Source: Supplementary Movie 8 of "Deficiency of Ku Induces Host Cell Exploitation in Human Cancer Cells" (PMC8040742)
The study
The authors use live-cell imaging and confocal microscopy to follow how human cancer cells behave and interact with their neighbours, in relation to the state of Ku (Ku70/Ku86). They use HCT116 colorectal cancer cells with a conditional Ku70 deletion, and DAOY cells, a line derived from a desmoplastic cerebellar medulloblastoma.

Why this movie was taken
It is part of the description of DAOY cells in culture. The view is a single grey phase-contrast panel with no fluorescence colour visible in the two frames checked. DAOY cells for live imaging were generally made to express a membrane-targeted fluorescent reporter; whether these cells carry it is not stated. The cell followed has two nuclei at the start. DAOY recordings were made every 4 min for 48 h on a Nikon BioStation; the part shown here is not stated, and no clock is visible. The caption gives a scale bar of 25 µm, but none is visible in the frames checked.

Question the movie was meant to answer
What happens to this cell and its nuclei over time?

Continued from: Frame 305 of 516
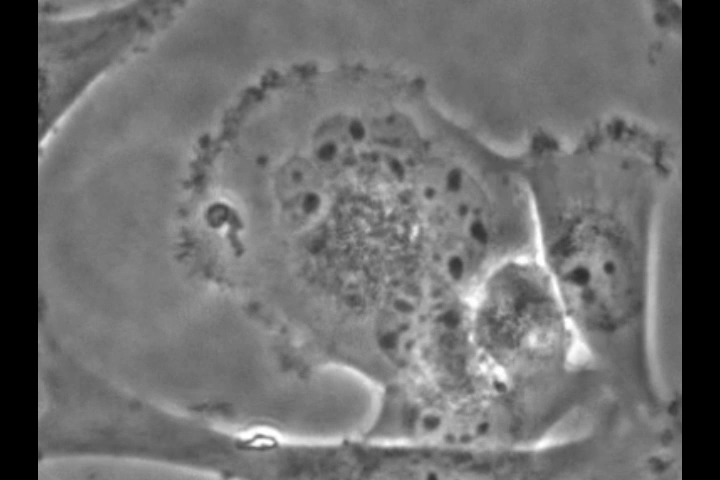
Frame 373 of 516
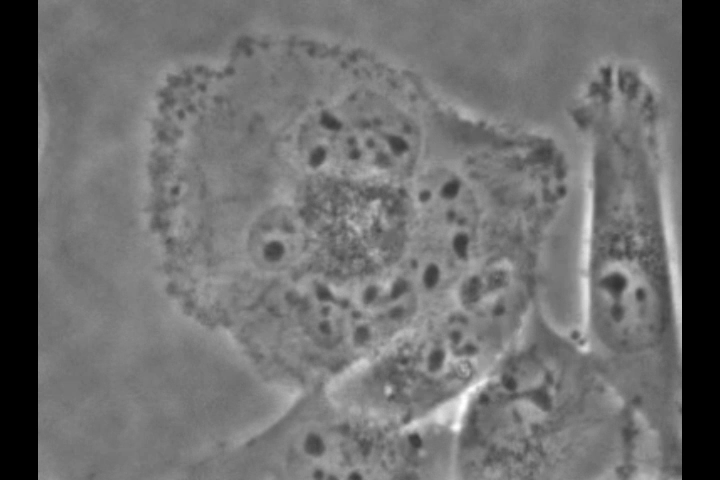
The followed cell settles into interphase as one large multinucleate cell. It stays flat, and at least four nuclei with nucleoli ring a granular centre that becomes more compact. No internal boundary appears between them, which supports failed cytokinesis over overlapping sheets. Their unequal sizes fit uneven chromosome sharing, and shared microtubules probably hold them around clustered centrosomes. The small outer nucleus becomes a clearer, rounder body with one prominent nucleolus. The fainter oval I counted beside the upper nucleus now lies within one broad outline, so it may be a lobe of that nucleus, or overlap it, rather than a separate small one.

The lower nucleus moves up to complete the ring. A bright border later forms beyond it, so it probably belongs to this cell. On the other side of that border, the right-hand group resolves into three spreading bodies, matching two daughters plus the smaller cell, though I cannot assign them.

The far-right neighbour gradually narrows behind a ruffled front and loses contact, while the followed cell extends a ruffled corner toward the gap.

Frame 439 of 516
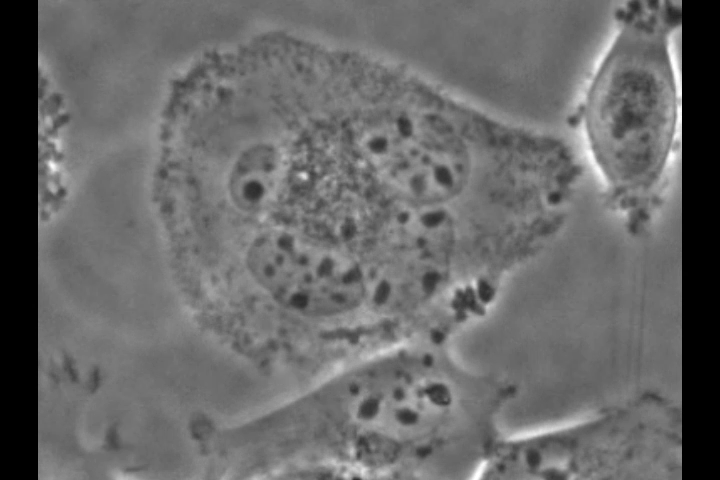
The followed cell remains one multinucleate interphase cell, and its nuclei now move as a set. All four keep outlines and nucleoli while drifting clockwise around the granular centre by about 30–45° in roughly an hour: the upper nucleus moves toward the right flank, the right one downward, the lower one toward the far flank, and the small one up. Shared motion supports a common cytoplasm and failed cytokinesis. Microtubules and dynein probably turn the ring around clustered centrosomes, although actin flow could contribute. The upper nucleus now looks like a single oval, supporting a lobe or overlap over an extra nucleus.

The cell's outer lamella smooths and it tapers toward the far-right neighbour. That neighbour slims and then, within one recorded image, pulls in its long tail and rounds, leaving parallel retraction fibres. It later lengthens again with ruffles at both ends. Rear release during migration fits, but its nucleoli are no longer visible, so mitotic entry remains possible. The cells below also draw back, opening bare dish between them.

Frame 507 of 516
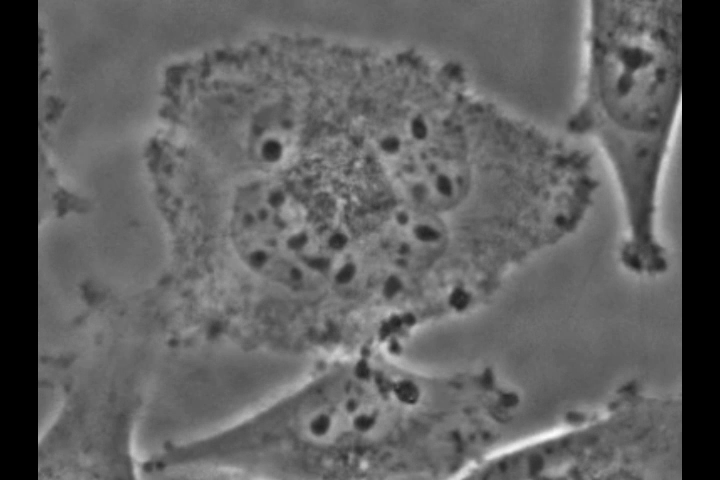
The followed cell stays in interphase as one multinucleate cell, and its nuclear ring keeps turning clockwise, but more slowly. All four nuclei advance together by about 15–25° over roughly an hour, near half the earlier rate, with the upper-right nucleus moving least, while the size of the ring stays nearly constant. The two lower nuclei press together along a narrow seam, but their outlines and nucleoli persist, so this is contact without visible fusion. Dynein pulling from clustered centrosomes may drive the turning, with contact between the large nuclei probably slowing it.

The outer lamella becomes more ruffled, and the corner facing the far-right neighbour broadens into an active edge. Dark clumps, probably ruffles or attached vesicles, travel along the lower margin and gather late at a narrowed contact with the cell below. A neighbouring lamella also reaches the lower outer corner.

The far-right neighbour elongates again and regains a clear nucleus with nucleoli, which favours migration over the mitotic entry I had left open.

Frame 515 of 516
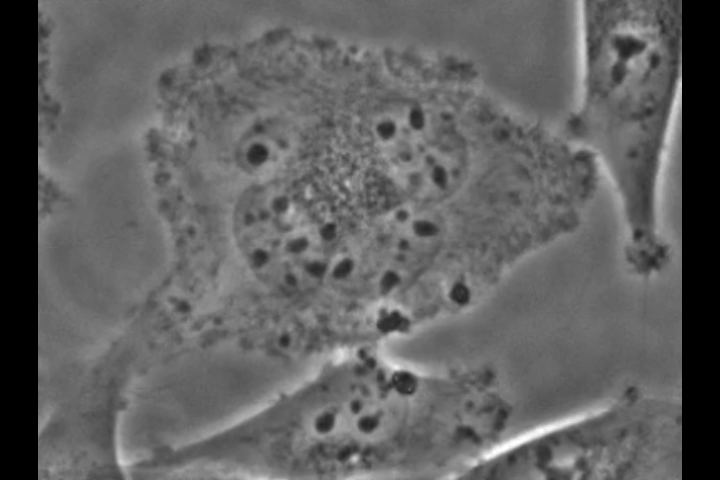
The followed cell ends in interphase with four nuclei in what appears to be one cytoplasm. Its nuclear ring shifts only slightly over this short step, no more than ordinary jostling, so it cannot show whether the slow clockwise turning has stopped. The two lower nuclei stay along their seam, and all four keep nucleoli, so no new mitosis begins.

The cell's leading corner loses its ragged ruffles and now meets the far-right neighbour's flank, as if contact has locally quieted actin protrusion; overlap could look the same. Dark clumps at the narrowed lower contact gather into one mass. Only one change of image separates the two views, nominally 4 min and at most about 8, so these changes were quick.

Overall, a binucleate cell entered mitosis, attempted a probably multipolar division, and returned with four nuclei of unequal size. Neither Ku's role nor the chromosome distribution is shown.

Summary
A DAOY cell with two nuclei passes through mitosis and apparently returns as one cell with four. At frame 1 it is in interphase, flat, with nucleoli in both nuclei, which draw together by frame 69 without merging. Around frame 95 both lose their nucleoli almost together, probably driven by Cdk1 in shared cytoplasm, and the cell rounds as adhesion loosens and its cortex contracts. It stays round until about frame 173, probably while the spindle checkpoint waits for many chromosomes to attach.

Between frames 173 and 193 it breaks into about three lobes. One flat part shows a nucleus by frame 223, while two lobes stay round and joined by a neck that narrows early and then no further. One lobe flattens by frame 289 and the other by frame 305, and no boundary remains visible. By frame 373 four unequal nuclei ring a granular centre, probably held by microtubules, and they remain to frame 515. The movie holds about 120 distinct images, each shown for four or five frames; at 4 min per image it spans about 8 h. No clock is shown, so this rests on the stated recording interval and on a clocked movie of the same cells.

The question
The movie largely answers it. The two nuclei stay separate in interphase (frames 1–69), enter mitosis together (95–113), and are replaced by at least four nuclei of unequal size (305–515). The cell attempts division (173–253), but no lasting separation is seen, so cytokinesis probably failed or the products rejoined. Shared nuclear turning between frames 373 and 507 supports one cytoplasm. Lobes in more than two directions and unequal nuclei fit multipolar chromosome separation, which is more frequent in tetraploid cells with defective p53 (PMC3208627); DAOY carries a TP53 mutation (PMC7176640). Mitotic slippage is not excluded. Spindle poles, chromosomes and membranes are unlabelled, and each lobe flattens between two consecutive images (283–289 and 297–305), so membrane merging is not seen directly. Ku's state is not shown.

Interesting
The parts of the divided cell recover at different rates: one has nucleoli by frame 223, about 40 min after lobing, while a lobe is still round at 297. This could mean local control of Cdk1 loss, temporarily closed bridges, or only delayed adhesion. A neighbour at the field edge cleaves in two by frame 95; one of its daughters spreads by about 173 while the other appears to stay round past 245. Delayed spreading therefore also seems to follow an ordinary division here, which favours adhesion. A cyclin B reporter with a membrane marker, plus photoactivated GFP to test cytoplasmic exchange, would separate these.

The nuclear ring turns clockwise around the granular centre by about 30–45° (373–439) and then 15–25° more (439–507), each over about an hour. Dynein acting from clustered centrosomes could turn it. I am fairly sure of the motion and unsure of the motor. Centrosome labelling with dynein or actin inhibition would test this.

The followed cell stays round for nearly 80 min before it breaks into lobes, while its right-hand neighbour rounds by 203 and cleaves by 245, about 40 min. The ratio of about two does not depend on the clock. Extra chromosomes or poles may prolong the checkpoint, but this is one cell of each kind. Tubulin and H2B labels, more binucleate cells, and Mps1 inhibition would test it.

